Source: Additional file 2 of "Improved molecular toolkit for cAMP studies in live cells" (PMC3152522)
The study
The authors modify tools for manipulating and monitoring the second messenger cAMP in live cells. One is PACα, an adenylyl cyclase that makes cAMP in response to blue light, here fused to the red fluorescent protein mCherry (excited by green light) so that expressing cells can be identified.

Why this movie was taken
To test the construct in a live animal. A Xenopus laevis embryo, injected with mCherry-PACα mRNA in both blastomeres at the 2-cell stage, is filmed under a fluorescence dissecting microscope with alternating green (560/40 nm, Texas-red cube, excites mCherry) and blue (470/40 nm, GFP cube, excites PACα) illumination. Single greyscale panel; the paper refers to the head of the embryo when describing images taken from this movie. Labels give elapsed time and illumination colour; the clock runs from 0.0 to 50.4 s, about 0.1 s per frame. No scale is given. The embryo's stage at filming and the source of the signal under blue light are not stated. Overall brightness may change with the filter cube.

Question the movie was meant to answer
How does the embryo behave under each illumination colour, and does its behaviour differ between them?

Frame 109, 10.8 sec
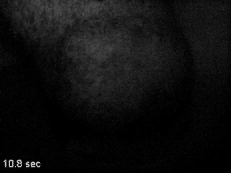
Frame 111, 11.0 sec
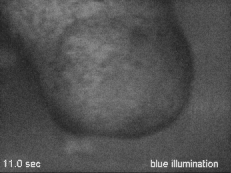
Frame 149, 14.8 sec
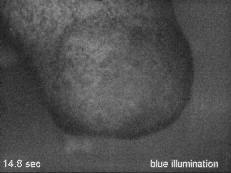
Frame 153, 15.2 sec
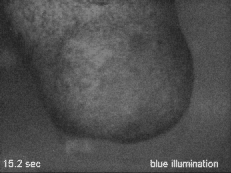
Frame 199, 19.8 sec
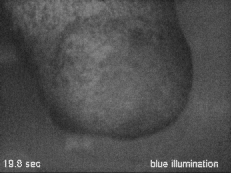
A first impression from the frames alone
Motor bursts occur only in blue light, with variable delays of several seconds. Seen: the embryo swings its head about 4 s into the first blue exposure. In the second it makes a small bout after about 6 s and a strong stroke after about 8 s. Each green period lasts about 8 to 9 s and shows no clear twitch. Each change of light seems to disturb the setup in both directions, yet the changes to green are not followed by a twitch, so mechanical disturbance alone is a weaker explanation. Inference: the variable delay fits cAMP raising the probability of a motor burst better than a fixed-latency reflex. The main rival is a slow native blue response, for example through melanopsin-like or other deep-brain opsins, which could also act over seconds. With only two or three bouts and no uninjected control, chance also remains possible.

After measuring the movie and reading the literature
Embryo twitches seconds after blue light starts
One frog embryo carrying a light-activated cAMP-making enzyme jerked its head about 4 s into one blue exposure and about 6.5 and 8.5 s into the next, with no jerk seen in three green periods; the paper already reports blue-only twitching with uninjected controls, but not the delay.

One movie of one embryo cannot establish the claim by itself: three bouts, or two independent ones, would all fall in blue by chance with p=0.09 or 0.20. No cyclase-dead control, cAMP readout or latency series exists.

The observation nonetheless holds in the pixels. In the first blue exposure the head swings once at 14.9-15.2 s, 4.1 s after the light comes on. In the second, a small stepped movement begins at 36.2 s and a strong stroke follows at 38.1 s, about 6.5 and 8.5 s after onset. Background marks barely move, while upper and lower head move differently, so the animal bends.

Both blue exposures contain a bout and none of the three green periods does. My first measure of this, a whole-image residual, failed its own check: a movement the size of the weak bout would have been missed in green. Tracking upper and lower head separately passes: the weak bout leaves a 1.3 px bend, and green never exceeds 0.38 px. Green is not motionless, however. Rigid shifts of 2-4 px occur at the ends of periods, one starting about 2 s before the switch. They show no bending, but whether the set-up moved or the embryo slid is not settled.

The source paper answers the main rival. It reports twitching in blue but not green, and scores uninjected embryos, at about 1% responding to either colour against about 58% of injected embryos in blue. A native opsin response alone is therefore unlikely. What it does not give is the delay: Fig 1D is aligned to the twitch, and no latency appears in the text or in either figure.

A delay of seconds is expected for such tools. Zebrafish with other light-activated cyclases in hindbrain locomotor neurons move after a mean 2.6 or 4.0 s. Noise in the Xenopus swimming circuit alone gives delays near 0.1 s after touch. Slow cAMP build-up towards a noisy threshold is the best reading, but inferred. Two measurements do not favour it: the second latency was longer, and no bout occurred in green after blue, though a cAMP signal may take about ten seconds to halve (for bPAC). Two onset latencies cannot distinguish a raised bout rate from a slow reflex with scatter.

Verdict: timing confirmed in one embryo; colour dependence and control already published; the delay is an unreported detail of a known kind. Deciding test: latencies aligned to light onset in PACα, cyclase-dead and mCherry-only siblings.

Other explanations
Native blue sensing (opsins): about 5%. Against: uninjected embryos insensitive to blue. Remains only if PACα sensitises a native pathway.

Heating or phototoxicity from blue: about 3%. Same control against. mCherry plus blue light is not separately controlled.

Mechanical disturbance: about 2% for the bouts. They come 4-8.6 s after the change, with a still background and bending; neither change to green is followed by a bout.

Chance in this movie: about 10%; p 0.09-0.20 alone, much less likely given Fig 1E.

Bouts 2 and 3 as one episode, about 1.9 s apart: about 30%.

Slow fixed-latency response with scatter: not excluded, about 25% as the reading of the delay.

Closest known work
Nearest: PMC10435232 (opened in part). Zebrafish larvae with bPAC or OaPAC in reticulospinal V2a neurons, 470 nm for 500 ms, move their tails at 2.6 ± 0.4 s and 4.0 ± 0.6 s. Same: blue-activated cyclase, vertebrate motor burst after seconds. Differs: enzyme, species, targeted expression, brief pulse. Non-expressing siblings also moved (13 movements against 32 and 26), and the OaPAC rate was not significantly above control (p=0.145). Left as new: only that PACα in a frog embryo also shows a seconds-long delay, in one animal.

PMC3152522 (source, opened): same movie, no latency.

PMC8522238 (opened in part): EuPAC in Drosophila neurons changed behaviour in light; bPAC signals in neurons peak at about 1.2 s, half-decay 10 s; N-terminal tagging lowered EuPACα activity.

PMC6292811 (opened in part): touch-evoked swimming in hatchling Xenopus has variable delays near 100 ms, far shorter.

PMC9810627, PMC8814574: listing only.

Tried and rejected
Phase correlation failed (library version); template matching used instead. Tracker jumps of 14-31 px at frames 297-299 are black frames. The deformation residual was tested by warping green frames and found too weak to exclude small bouts in green, so that use of it is withdrawn; upper-lower tracking is used instead. Motion at 19.1-19.8 s rejected as a bout because the background moves. Green end shifts rejected as bouts because they are rigid, cause not settled. Jitter at 39-41 s not counted. Shorter latency in the second exposure was looked for and not found. Searches on Xenopus motility onset and tadpole cAMP optogenetics gave nothing relevant.

